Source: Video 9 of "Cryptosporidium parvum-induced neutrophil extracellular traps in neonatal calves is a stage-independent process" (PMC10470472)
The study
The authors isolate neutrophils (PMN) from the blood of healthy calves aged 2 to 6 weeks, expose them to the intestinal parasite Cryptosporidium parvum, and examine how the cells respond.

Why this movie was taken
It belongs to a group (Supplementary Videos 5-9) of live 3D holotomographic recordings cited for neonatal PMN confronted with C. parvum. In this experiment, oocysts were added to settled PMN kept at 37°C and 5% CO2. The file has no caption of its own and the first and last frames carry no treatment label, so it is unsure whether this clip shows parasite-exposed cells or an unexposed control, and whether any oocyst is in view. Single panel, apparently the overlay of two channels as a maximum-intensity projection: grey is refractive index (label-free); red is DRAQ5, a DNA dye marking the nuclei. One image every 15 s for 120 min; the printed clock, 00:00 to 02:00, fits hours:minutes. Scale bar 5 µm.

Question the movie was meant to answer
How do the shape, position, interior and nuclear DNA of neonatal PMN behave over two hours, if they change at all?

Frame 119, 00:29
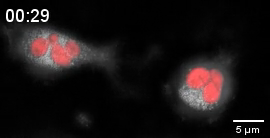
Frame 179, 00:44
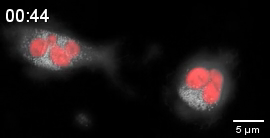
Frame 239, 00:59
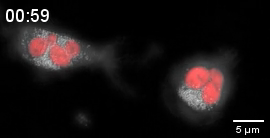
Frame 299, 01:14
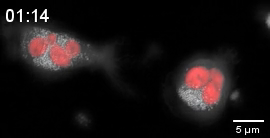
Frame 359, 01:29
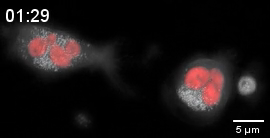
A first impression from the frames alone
Granule texture changes from fine grain to coarse, resolved grains, then thins in only one cell. In the first minutes both interiors look finely speckled. From about 00:24 to 00:58 individual grains and short worm-like chains become distinct, with small dark gaps among them in the three-lobed cluster. Later the four-lobed cell loses grains while the three-lobed cluster stays dense. Contrast therefore rises before it falls, which simple steady secretion would not predict. Granules may stop jittering, so that each tomogram blurs them less; they may clump or fuse; or water may be lost from or gained by the cytoplasm between them. Slowed granule motion would report a change in cytoplasmic activity or stiffness that still outlines cannot show. The two cells then differ in fate under the same imaging.

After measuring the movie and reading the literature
Neutrophil granules stop moving within half an hour
In one film of calf white blood cells given a parasite, the storage granules churn at first and then almost stop moving in all four cells measured (half-way at about 13-17 minutes), which probably explains most of the change from blurred to distinct grain; why they stop cannot be told because no unexposed time-lapse was found.

Why the cells stop cannot be tested: no unexposed time-lapse was found, since Video 5 appears to be a focal stack, and the evidence is one field of four cells.

What is seen is firm. Neutrophil granules churn as the cell crawls, and the first reader suspected that they later stop. Video 9 is a crop of Video 8, which gives four measurable cells. In 4 of 4 the granule pattern is reshuffled within a minute at first (1-min correlation 0.29-0.64) and nearly unchanged by 40 min (0.88-0.97). Midpoints lie at 13-17 min at 1-min lag, and spread over 7-20 min at 5-min lag. Local flow does not explain it. Kymographs change from wandering to straight stripes. A stuck particle is stable from the start and loses contrast while granules gain it, which meets the reader's own refutation test.

Sharpening is clear in 3 of 4 cells and weak in C. A small early broadening of texture occurs in all four, so clumping or packing is not excluded. Because patterns decorrelate over tens of seconds, less motion blur may not be the whole reason; faster jitter is not measurable.

The reader's late contrast between the two cells becomes two of four: A and C fade, B and D do not. Most tracked grains remain, 84% in A and 92-97% elsewhere, as an upper limit, so wholesale secretion is unlikely, while sporadic loss in A is possible. From 40 to 116 min the granule field stretches 6-14% in all four, but the cell outline grows clearly in only A and C and shrinks in D. Dilution or thinning is a plausible reason for fading (inference), yet B stretches without fading. Rim motion falls early but recovers in B and C, so I do not claim that all surface motion ends.

The paper describes crawling and granule mobilization, notably in the first 10 min. I found no report of the later stop. Fig. 2 shows the late state without comment.

For cause, no free oocyst is seen touching A or B at arrest, but bodies lie near C and D. I lean slightly to illumination with a DNA dye or culture conditions (inference). Light lowers internal motion in other cells, and neutrophil actin shuts down before NETosis. Settling after handling, or a soluble parasite factor, could do the same. Recording unexposed cells at the same and at lower light, with a membrane-integrity dye, would decide.

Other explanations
1. Focus, reconstruction or compression change: against - stuck particle stays correlated and loses contrast while granules gain it; no duplicated frames. One early particle only. 0.03 as main cause.
2. Something other than arrest makes the grains sharper (packing, cell thickening, refractive contrast): for - core grey rises before it falls (A 105->136), and patterns decorrelate over tens of seconds so slow motion would blur a brief scan little; faster jitter is not measurable at 15 s. 0.3 as the larger contributor.
3. Fusion or clumping: for - small early rise in autocorrelation in 4 of 4 and fewer peaks in B by 30 min; against - peaks later rise in A, C and D, autocorrelation narrows in A and C. Not excluded; 0.1.
4. Steady secretion: against - most tracked grains persist; for - 8 of 70 lost in A, 0 in B, 2 in C, 4 in D. 0.1 as main event; sporadic loss in A possible.
5. Parasite-induced actin arrest or early NETosis: for - oocyst-like body near C from about 10 min and small bright bodies beside D from about 6 min; thresholded nuclear area rises in 4 of 4 (A 782->930, B 849->999, C 807->932, D 712->882 px); against - A and B arrest with no free oocyst seen touching them, and lobes stay separate to 120 min. 0.3.
6. Light or dye injury: for - arrest is field-wide, midpoints within about 3 min at 1-min lag; against - they spread 7-20 min at 5-min lag, no dose test. DRAQ5 dimming could be plain bleaching. Part of the 0.45.
7. Settling or cooling after addition of oocysts: for - shared timing, early spreading of D; untested. 0.25.
8. Water loss: against - granule field expands. 0.05.

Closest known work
Nearest opened:
PMC6458150 (Gladstein 2019, passages opened): label-free; continuous UV steadily lowers moving mass within the first 10 min to a stable low state. Same: internal motion falls under illumination within minutes. Differs: other cells, UV, nanoscale signal, not granules.
PMC4471680 (Metzler 2014, passages opened): human neutrophils facing C. albicans depolarise and round up, a "global and abrupt downregulation of actin dynamics", immediately before nuclear decondensation. Same: neutrophil movement stops. Differs: granule motion not measured in the passages read; here lobes stay separate.
PMC6138659 (Neubert 2018, passages opened): phases of NETosis, with chromatin expansion and rounding. Differs: neither full chromatin expansion nor rupture here.
PMC10317692 (Besnoitia, passages opened): same microscope type; adult bovine PMN crawl at 5-30 min and vital NETosis is shown; no granule arrest in the passages read.
Seen in search only: PMC7502743 (title: actin disassembly is early in NETosis); PMC8945010 (C. parvum and bovine PMN).
Left as new: measured near-arrest of granules in calf PMN by holotomography, in four cells of one field. My searches did not find that; they match titles and abstracts only.

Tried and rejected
- Automated oocyst detection: picked up cell fragments from the first frames; discarded, replaced by viewing.
- Thresholded edge change: flickers, no clear fall after 10 min, so it does not support a stop of surface motion.
- "Only the fading cells swell" (outline area): contradicted by granule-field stretch, B 13.7% like A 13.2%. The two measures disagree and I could not reconcile them.
- Peak counts as grain number: rise as grains space out, and core and whole-cell counts disagree for A.
- My first-draft statement that texture does not broaden was too strong: there is a small early rise in 4 of 4.
- 5-min-lag sigmoid: poorly constrained for A, meaningless for particle 2. Particle 1 lands at about 6 min, so is not an early control.
- DRAQ5 fall (B 118->87): bleaching, leakage and chromatin change cannot be separated.
- Late spikes in A (about 108-116 min) coincide with oocyst-like bodies touching the outline; not interpreted.

